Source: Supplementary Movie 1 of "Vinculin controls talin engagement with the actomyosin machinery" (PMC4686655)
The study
The authors use mouse kidney collecting-duct cells in which both talin genes, talin1 and talin2, are knocked out (TKO cells). They put back full-length or mutant talin and examine how talin, vinculin and actin work together in cell-matrix adhesions.

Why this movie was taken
It is part of the basic description of the TKO cells and of the full-length talin construct. A TKO cell transfected with GFP-tagged full-length talin (bright signal) is in the same field as several non-transfected TKO cells, which carry no GFP and appear only in the grey transmitted-light-like image. Single panel. Imaging was started before the cells were added to fibronectin-coated glass, at 37 °C and 5% CO2. One image every 150 s, for 2 hours; the yellow clock appears to be hours:minutes, running from 00:17 to 02:00 in the usable frames. Scale bar (white) 40 µm.

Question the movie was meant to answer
How do cells with and without GFP-talin behave on fibronectin-coated glass over this time, in shape, area and position?

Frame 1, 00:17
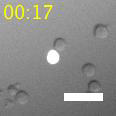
These epithelial cells from the mouse kidney collecting duct have just been offered fibronectin, which they normally grip through integrins, chiefly α5β1 and αv types. Talin works on the inner side of that bond: its head binds the β-integrin tail and favours the ligand-binding state, while its rod binds actin and, when stretched, exposes sites for vinculin. In other cells this linkage lets actin polymerisation push the margin outward over adhesions that hold, so a settled cell flattens and later crawls. With both talin genes deleted, the neighbours test how much of this is possible without talin, and the cell carrying GFP-talin tests whether the full-length protein alone restores it.

At 00:17 no cell has visibly spread. The knockout cells are shaded spheres about 13 µm across, without lamellae, and the GFP-talin cell is just as compact, a slightly oval body of about 13 by 15 µm touching a knockout neighbour. Cortical tension probably still sets the shape of both kinds, so they begin from a similar state. Whether any is yet bound to fibronectin or merely resting on it cannot be judged from one frame, and the saturated GFP signal hides whether talin has gathered into adhesions.

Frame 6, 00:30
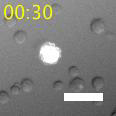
The cell carrying GFP-talin has gripped fibronectin and started spreading, while its knockout neighbours have not. It first puts out a small corner by 00:20 and several points by 00:22. By 00:25 the gaps have filled, and growth then slows, leaving a rough-edged disc about 22 µm across at 00:30, with over twice the starting projected area. One side has stayed almost in place while the others advanced, so its small shift is growth rather than crawling. Probably actin polymerisation pushes the margin out and talin-linked integrins hold each advance; the folded edge at 00:30 may be a ruffle, where membrane lifted without holding.

The knockout cells stay round, about 13 µm across, but they do not all move alike. Two appear to sweep past in the same direction, at first by 20–26 µm between frames, each touching the spreading cell for a frame or two. Without lamellae, that shared, fast motion looks like passive drift in the medium, implying no firm attachment. At least three others stay within about 8 µm of where they began, and one of them is briefly pointed before rounding again, so weak tethering is possible. Saturation still hides any adhesions.

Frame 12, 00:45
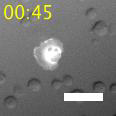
The GFP-talin cell has moved from a rough disc to a flattened cell with a broad lamella, so its grip on fibronectin now supports sustained spreading. The advance is halting: a thin skirt appears on one flank at 00:32, partly folds back by 00:35, and a bright ridge circles much of the cell at 00:40 with fainter membrane outside it. The ridge is gone by 00:42 as the lamella widens, reaching about 30 by 33 µm at 00:45, nearly double the 00:30 area. The ridge was probably a ruffle of folded membrane, though gathered talin could contribute. The margin is now lobed with a notch, and the thick body sits toward the flank that advanced least, an asymmetry but not yet migration. Dark holes in the body show compartments that exclude talin; vacuoles or parts of the nucleus would both fit. Bright marginal patches could be adhesions or folds.

The knockout cells stay round. Some keep drifting, while one comes to rest below the spread cell by about 00:35 and then shifts only several micrometres, still unflattened. Two small ones meet and remain together without flattening, so that contact does not substitute for talin.

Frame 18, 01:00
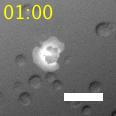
The GFP-talin cell has passed from fast spreading to slower reshaping, its area growing only modestly to about 33 by 36 µm. The bright marginal patches vanish by 00:47 as the lamella evens out, so they were more likely brief folds than lasting adhesions. By about 00:50 the least-advanced flank is drawing inward, by roughly 3 µm, between two protruding lobes. Protrusion there is probably losing to actomyosin tension along a poorly anchored edge, while the held lobes keep their reach. This resembles early polarity, but the cell stays in place. A faint speck of membrane also pokes into the notch on the other side from about 00:47, then fades by 01:00, a protrusion that probably failed to anchor.

The body dims and its talin-poor areas enlarge, the upper two nearly merging. The cell's total recorded talin signal does not fall, so thinning and redistribution fit better than bleaching or loss. The largest area could be the nucleus, which normally excludes talin.

The knockout cells remain round. One travels about 25 µm, others drift in different directions, and the small pair turns without separating. One of that pair reaches the GFP-talin cell's margin, still unspread.

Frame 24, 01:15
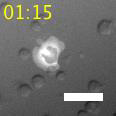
The GFP-talin cell has nearly stopped gaining area and now holds its shape, still about 33 by 36 µm, while remodelling locally. Its lobes barely move and the inward-curved flank between them persists, as expected if anchored lobes balance actomyosin tension along a poorly held edge. Protrusion has not ceased: in the notch on the opposite side, where the earlier speck had faded, a small point appears by about 01:07. This time it lasts and becomes a faint, rounded tab by 01:15, probably new actin-driven lamella. The cell is still not migrating.

Its talin-poor areas have joined into one curved region around a bright wedge of cytoplasm. Fusing vacuoles or talin-rich cytoplasm withdrawing from over the nucleus would both fit.

The knockout cells remain round. One drifts against the GFP-talin cell around 01:05–01:10, then moves a few micrometres away without spreading, so this brief contact neither captures it nor replaces talin. The small pair is no longer distinct: one member fades beside the lower lobe, where a dim patch at 01:15 could be that cell overlapping it or a local fold.

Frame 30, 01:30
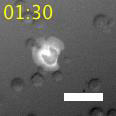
The GFP-talin cell is filling in its outline rather than enlarging overall. The faint tab in the notch broadens in stages to roughly 10 µm by 01:30 and comes close to joining the neighbouring lobe, whose lamella also widens and smooths, while the overall span stays near 33 by 36 µm. Actin-driven protrusion has probably found new anchorage there, which supports reading the tab as lamella. The opposite flank remains curved inward, so the cell still protrudes unevenly without migrating. Its talin-poor region narrows as the bright wedge beside it broadens, so cytoplasm is probably being redistributed; this does not settle nucleus versus vacuoles.

The knockout cells remain round. One drifts about 10 µm to the notch and lingers there from about 01:22, still unspread, so even longer contact does not substitute for talin. The dim patch on the lower lobe clears by 01:17, and a faint body then appears just outside and shifts along the margin, favouring an overlapping knockout cell over a fold.

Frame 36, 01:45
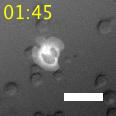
The GFP-talin cell is now holding its spread area rather than adding to it. Its span stays near 33 by 36 µm, and the tab keeps its reach for the full 15 minutes, as expected if talin-linked adhesions there resist retraction. The notch beside the tab and the inward-curved flank both persist, so the cell remains lobed without migrating.

Its interior still rearranges: the bright wedge of cytoplasm extends across the curved talin-poor region, and between about 01:37 and 01:45 divides it into two separate areas. This weakens my idea of fused vacuoles, which would not readily split again. Talin-rich cytoplasm crossing over a nucleus, or between separate compartments such as two nuclei or a nucleus and a vacuole, fits better.

The knockout cell in the notch slips along the margin, parts slightly around 01:37, then returns, still unspread, so its contact was loose. Others drift roughly 6–8 µm, yet two near the lower margin barely move, and one of these has stayed within about 10 µm since 00:35; they may be weakly tethered or simply resting there, but neither flattens. From about 01:35 another round body lies partly against the lower margin, probably the faint knockout cell seen there earlier.

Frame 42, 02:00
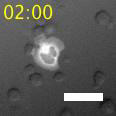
The GFP-talin cell remains spread and in place, but its edge is still active. The tab pushes out about 3 µm, mostly after 01:52, with an increasingly ragged front, taking the long span to about 38–39 µm. A round knockout cell comes to lie close against that front from about 01:55, so its shading may exaggerate the raggedness, though the tab's talin signal itself also strengthens. Across the notch, the smooth lobe becomes uneven from about 01:55: a small bright point juts about 1 µm beyond the old margin while the shoulder beside the notch looks cut back. This could be partial retraction between surviving attachments, or a fold, but the knockout cell lying against the shoulder may be shading it, and the lobe otherwise keeps its reach. The two talin-poor areas persist, so they are probably lasting compartments, but still unidentified.

The knockout cells stay round and lamella-free to the end. Several shift by 3–10 µm, while the two near the lower margin still barely move, so weak, talin-independent tethering remains possible. Small knobs appear beside two distant cells, perhaps blebs or debris, without flattening. Full-length talin therefore accompanies spreading and sustained grip, though only one expressing cell is seen here, and it never migrates.

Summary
Talin joins fibronectin-bound integrins to actin, so protrusion pushed out by actin can hold its ground. At 00:17 the GFP-talin cell and its knockout neighbours are all compact, about 13–15 µm across, with no lamellae. The GFP-talin cell puts out its first corner by 00:20 and becomes a rough disc about 22 µm across by 00:30. It reaches about 30 by 33 µm at 00:45, after a ruffle-like ridge appears at 00:40 and disappears. Growth then slows as one flank draws inward by about 3 µm between lobes that keep their reach, probably because actomyosin tension is balanced by adhesions there. A faint speck in the opposite notch fades by 01:00, but from about 01:07 a new tab grows there and lasts, while the overall span stays near 33 by 36 µm until about 01:45. By 02:00 the tab has advanced about 3 µm and a neighbouring lobe has become uneven, so the edge is still active. The knockout cells stay round, even after touching the spread cell; some are carried past while others hold roughly the same place. The molecular steps are inferred; no adhesions, integrins or actin are resolved.

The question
The movie partly answers this. The visible difference is clear: the GFP-talin cell changes from a compact body (00:17) to a broad, lobed one (00:45), increasing its projected area about fivefold, from 150–190 to about 855 µm², by 01:15. It stays in place through 02:00 without migrating. The knockout cells remain round and unspread throughout. In position they differ among themselves: early on, two appear to sweep past in the same direction by 20–26 µm between frames, as passive cells in moving medium would, while at least three stay within about 8 µm until 00:30. In other work, fibroblasts lacking both talins were also round and failed to adhere measurably to fibronectin without manganese (PMC4749545), whereas endothelial cells depleted of talin1 could begin to spread but not stay spread (PMC2958305). However, only one expressing cell is seen here, with no GFP-only control, so the movie cannot show how reproducible the rescue is or exclude an effect of transfection. It also cannot prove that every knockout cell is unattached, and the first 17 minutes are missing.

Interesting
Some knockout cells hold their place without ever flattening. One below the spread cell stays within about 10 µm from 00:35 to the end, and it and a neighbour barely move from 01:30. Weak, talin-independent tethering is possible, perhaps through kindlin-supported integrins, but they may simply be resting or sheltered there. Confidence is low. Gentle flow, with and without integrin-blocking antibodies, would test it. Manganese would be a useful comparison, since it let talin-deficient fibroblasts begin isotropic spreading (PMC4749545).

The GFP-talin cell keeps an inward-curved flank from about 00:50 to the end, yet never migrates. Tension along a poorly anchored edge could hold this shape. I am sure of the shape but only moderately of the cause. Imaging paxillin and actin while inhibiting myosin II would test it.

Talin-poor areas in its body join into one curved region by 01:15, narrow by 01:30 and are two again by 01:45. Talin-rich cytoplasm may cross over a nucleus or lie between two compartments; fused vacuoles seem less likely. Their identity is uncertain. A live DNA dye, a vacuole marker and confocal sections would settle it.

